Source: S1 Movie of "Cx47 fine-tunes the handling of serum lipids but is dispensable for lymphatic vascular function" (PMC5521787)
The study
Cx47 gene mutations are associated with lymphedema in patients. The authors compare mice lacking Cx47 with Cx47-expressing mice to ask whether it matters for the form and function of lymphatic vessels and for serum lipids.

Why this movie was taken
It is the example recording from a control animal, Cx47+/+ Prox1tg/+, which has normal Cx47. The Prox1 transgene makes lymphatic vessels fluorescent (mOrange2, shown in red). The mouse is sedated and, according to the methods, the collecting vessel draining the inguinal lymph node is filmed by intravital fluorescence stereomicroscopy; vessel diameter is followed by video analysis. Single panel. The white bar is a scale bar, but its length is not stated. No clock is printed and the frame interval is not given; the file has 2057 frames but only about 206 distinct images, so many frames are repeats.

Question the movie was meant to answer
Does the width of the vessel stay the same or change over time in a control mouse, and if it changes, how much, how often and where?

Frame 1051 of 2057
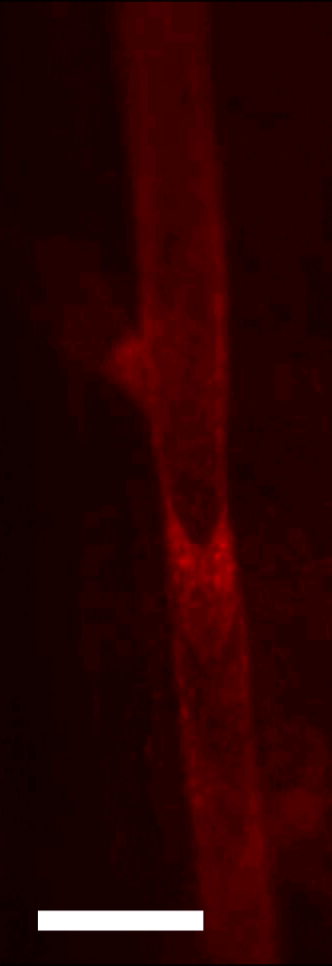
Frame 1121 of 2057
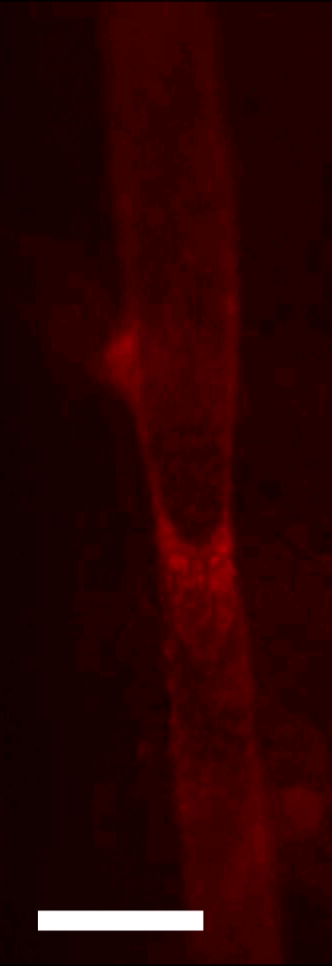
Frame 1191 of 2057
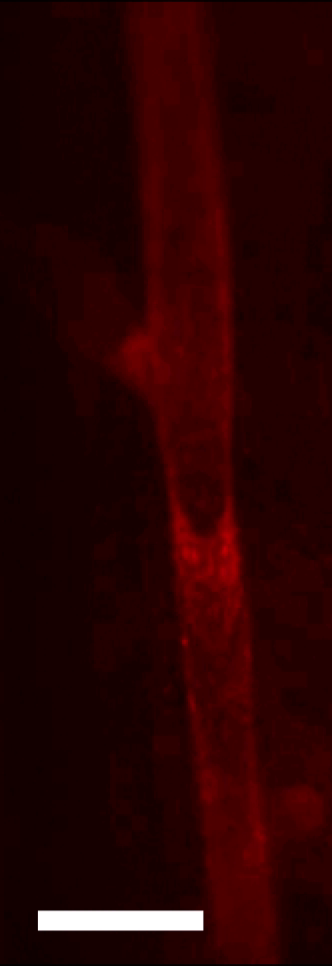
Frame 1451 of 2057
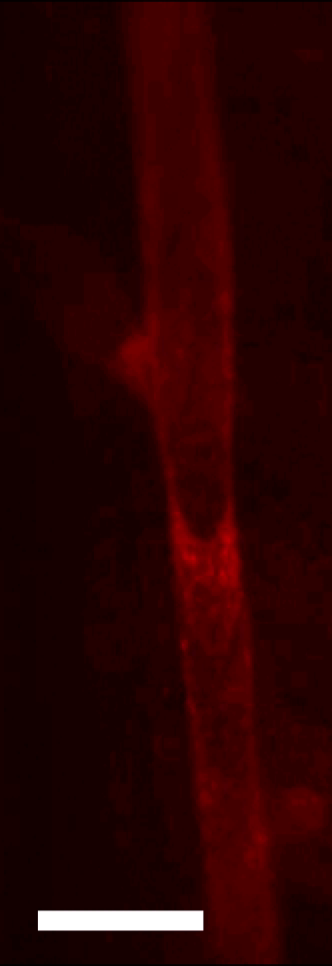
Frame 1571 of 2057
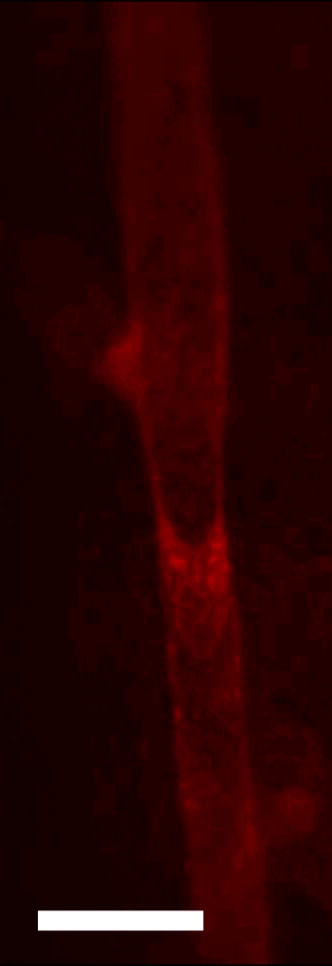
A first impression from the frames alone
Every-other-beat alternation of fill and squeeze on one side of the valve only. Earlier measurements in the notes show about ten successive strokes in which a larger fill ends in a looser squeeze and the next, smaller fill in a tighter one (sampled at the tight 1055, 1523 and 1758 and the looser 1191). The segment beyond the valve contracts in step but barely alternates. Excitation is therefore shared while stroke strength or load differs locally. That argues against a simple alternation of one pacemaker's strength. Guesses: residual volume limiting the next fill, alternating inflow from the tributary, or alternating calcium release in local muscle. The background does not predict this. Breathing motion beating against the image interval remains a possible artefact.

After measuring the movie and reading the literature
Lymph vessel segment fills fully every other beat
In one vessel of one living mouse, the segment on one side of a valve fills more and then less on alternate beats in the last nine of sixteen measured beats, while the segment beyond the valve beats in step with at most a faint alternation.

A collecting lymphatic is a chain of small pumps separated by valves. This recording shows one valve, the segment on either side of it, and a tributary joining one side. No pressure, flow, calcium or breathing record exists and there is no second movie, so cause and generality are untested. Everything below concerns one vessel in one sedated control mouse.

I measured wall-to-wall width in all 206 distinct images. Both sides contract together in 16 of 16 beats. In the last nine, the tributary-side segment fills to about 121 px, then about 110 px, in strict order, and the larger fill ends in the looser squeeze. Both alternations are 9-10% of width, p about 0.008, and survive every late/early split tried. Beyond the valve they are at most 2% and not significant, and the contrast survives scaling by the local stroke. Maps of the difference between alternate beats outline the tributary-side wall and fade at the valve. Lateral motion and image sampling do not explain it.

The first reader suggested local stroke strength or load. Load fits better: fractional shortening shows no alternation (p=0.43), so a fuller start alone accounts for the looser squeeze. Refill rate alternates in 16 of 16 beats on the tributary side, including the first seven, where widths do not alternate significantly. In fast beats this side refills about one image ahead of the segment beyond the valve; in slow beats the lead nearly disappears.

Some measurements limit this. Refill also alternates faintly just beyond the valve, and pooled peak rate at the bottom edge alternates by 35%, although its rows disagree and its five-image gain does not alternate. "One side only" is therefore secure for width, not for refill rate. Normalised refill is not significant in late beats, so fast late refill partly reflects larger excursion.

The cause is open. Elastic suction after a tighter squeeze fits late beats (slope -1.5, r=-0.95) and is an established filling mechanism. In early beats, however, beat parity predicts peak refill rate and squeezed width does not, which leans modestly to a supply or backflow working at half rate. The visible tributary shows no such signal in a poor image region.

The paper gives only mean frequency and amplitude. Ten searches found half-frequency contraction under imposed flow in isolated ducts, but no spontaneous filling alternation; most papers were read by keyword. Pressures on both sides of the valve, with tributary and outlet in view, would decide.

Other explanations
1. Self-generated alternation by residual volume and elastic suction (about 30%).
- For: late squeezed width predicts next fill, slope -1.5, r=-0.95; full width predicts squeezed width, slope 0.55. The product, about -0.84, is near the -1 that sustains alternation. Suction filling is known (PMC5608746).
- Against: refill rate alternates early, when squeezed widths do not predict it (r=-0.07). Early five-image gain does correlate weakly (r=-0.42).

2. Alternating muscle calcium, contraction or relaxation (about 15%).
- For: not measured; alternating relaxation could alter refill speed; absolute stroke alternates slightly (p=0.034).
- Against: fractional shortening does not alternate.

3. Tributary pumping at half rate (one form of the lead explanation, about 20%).
- For: it joins on the alternating side.
- Against: whole-region brightness and area show no parity (all p>0.75); weak, because the region is dim, drifting and compressed.

4. Half-rate supply arriving from beyond the valve or backflow from the unseen end (forms of the lead explanation, about 30% together).
- For: faint refill alternation at rows 640-690 and in pooled bottom-edge rate.
- Against: rows 690-735 show none; bottom rows disagree with one another.

5. Breathing, motion or sampling artefact (under 5%).
- Against: surrogate test, no lateral parity, local extent.

6. One pacemaker's strength alternating along the whole vessel (under 5%).
- Against: amplitude barely alternates beyond the valve even after scaling.

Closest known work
Nearest opened: PMC6456495 (by keyword). Rat thoracic ducts under imposed oscillating flow can contract on every other flow peak. Same: a 2:1 relation between flow and pumping. Differs: ex vivo, imposed flow, contraction at half the applied frequency. Left as new: spontaneous in vivo alternation of filling with every beat present, strong on one side of a valve.

Others opened by keyword:
- PMC5608746: suction filling after contraction; a possible mechanism, no alternation in the passages read.
- PMC5147819: in vivo mouse diameter traces and model with irregular cycles; no period-2 pattern found.
- PMC4785392: intravital imaging of the mouse flank collector; no alternation found.
- PMC4742072: model of branching networks and junction timing; no alternation found.
- PMC12148206, PMC6650476, PMC10692214, PMC10516884: no alternation of filling found.

Not opened: PMC8742136, cardiac pulsus alternans (abstract), the classic analogue.

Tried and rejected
- Alternating fractional shortening: none detected (late p=0.43).
- Sampling alias: surrogate 99.9th percentile 1.3 against 3.2 px/image.
- Lateral motion: no parity (all p>0.3).
- Hidden equal alternation beyond the valve: rejected for amplitude after scaling; not fully rejected for refill rate.
- Alternating beat interval: not significant (all p=0.92, early p=0.086, late p=0.31).
- Tributary half-rate pumping: no signal in region brightness, area or mouth edge, low power. The minimum of the bright mouth patch gave late p=0.02, one of 24 tests and overlapping the moving wall; discounted.
- Fixed-brightness width: poor estimator, not relied on.

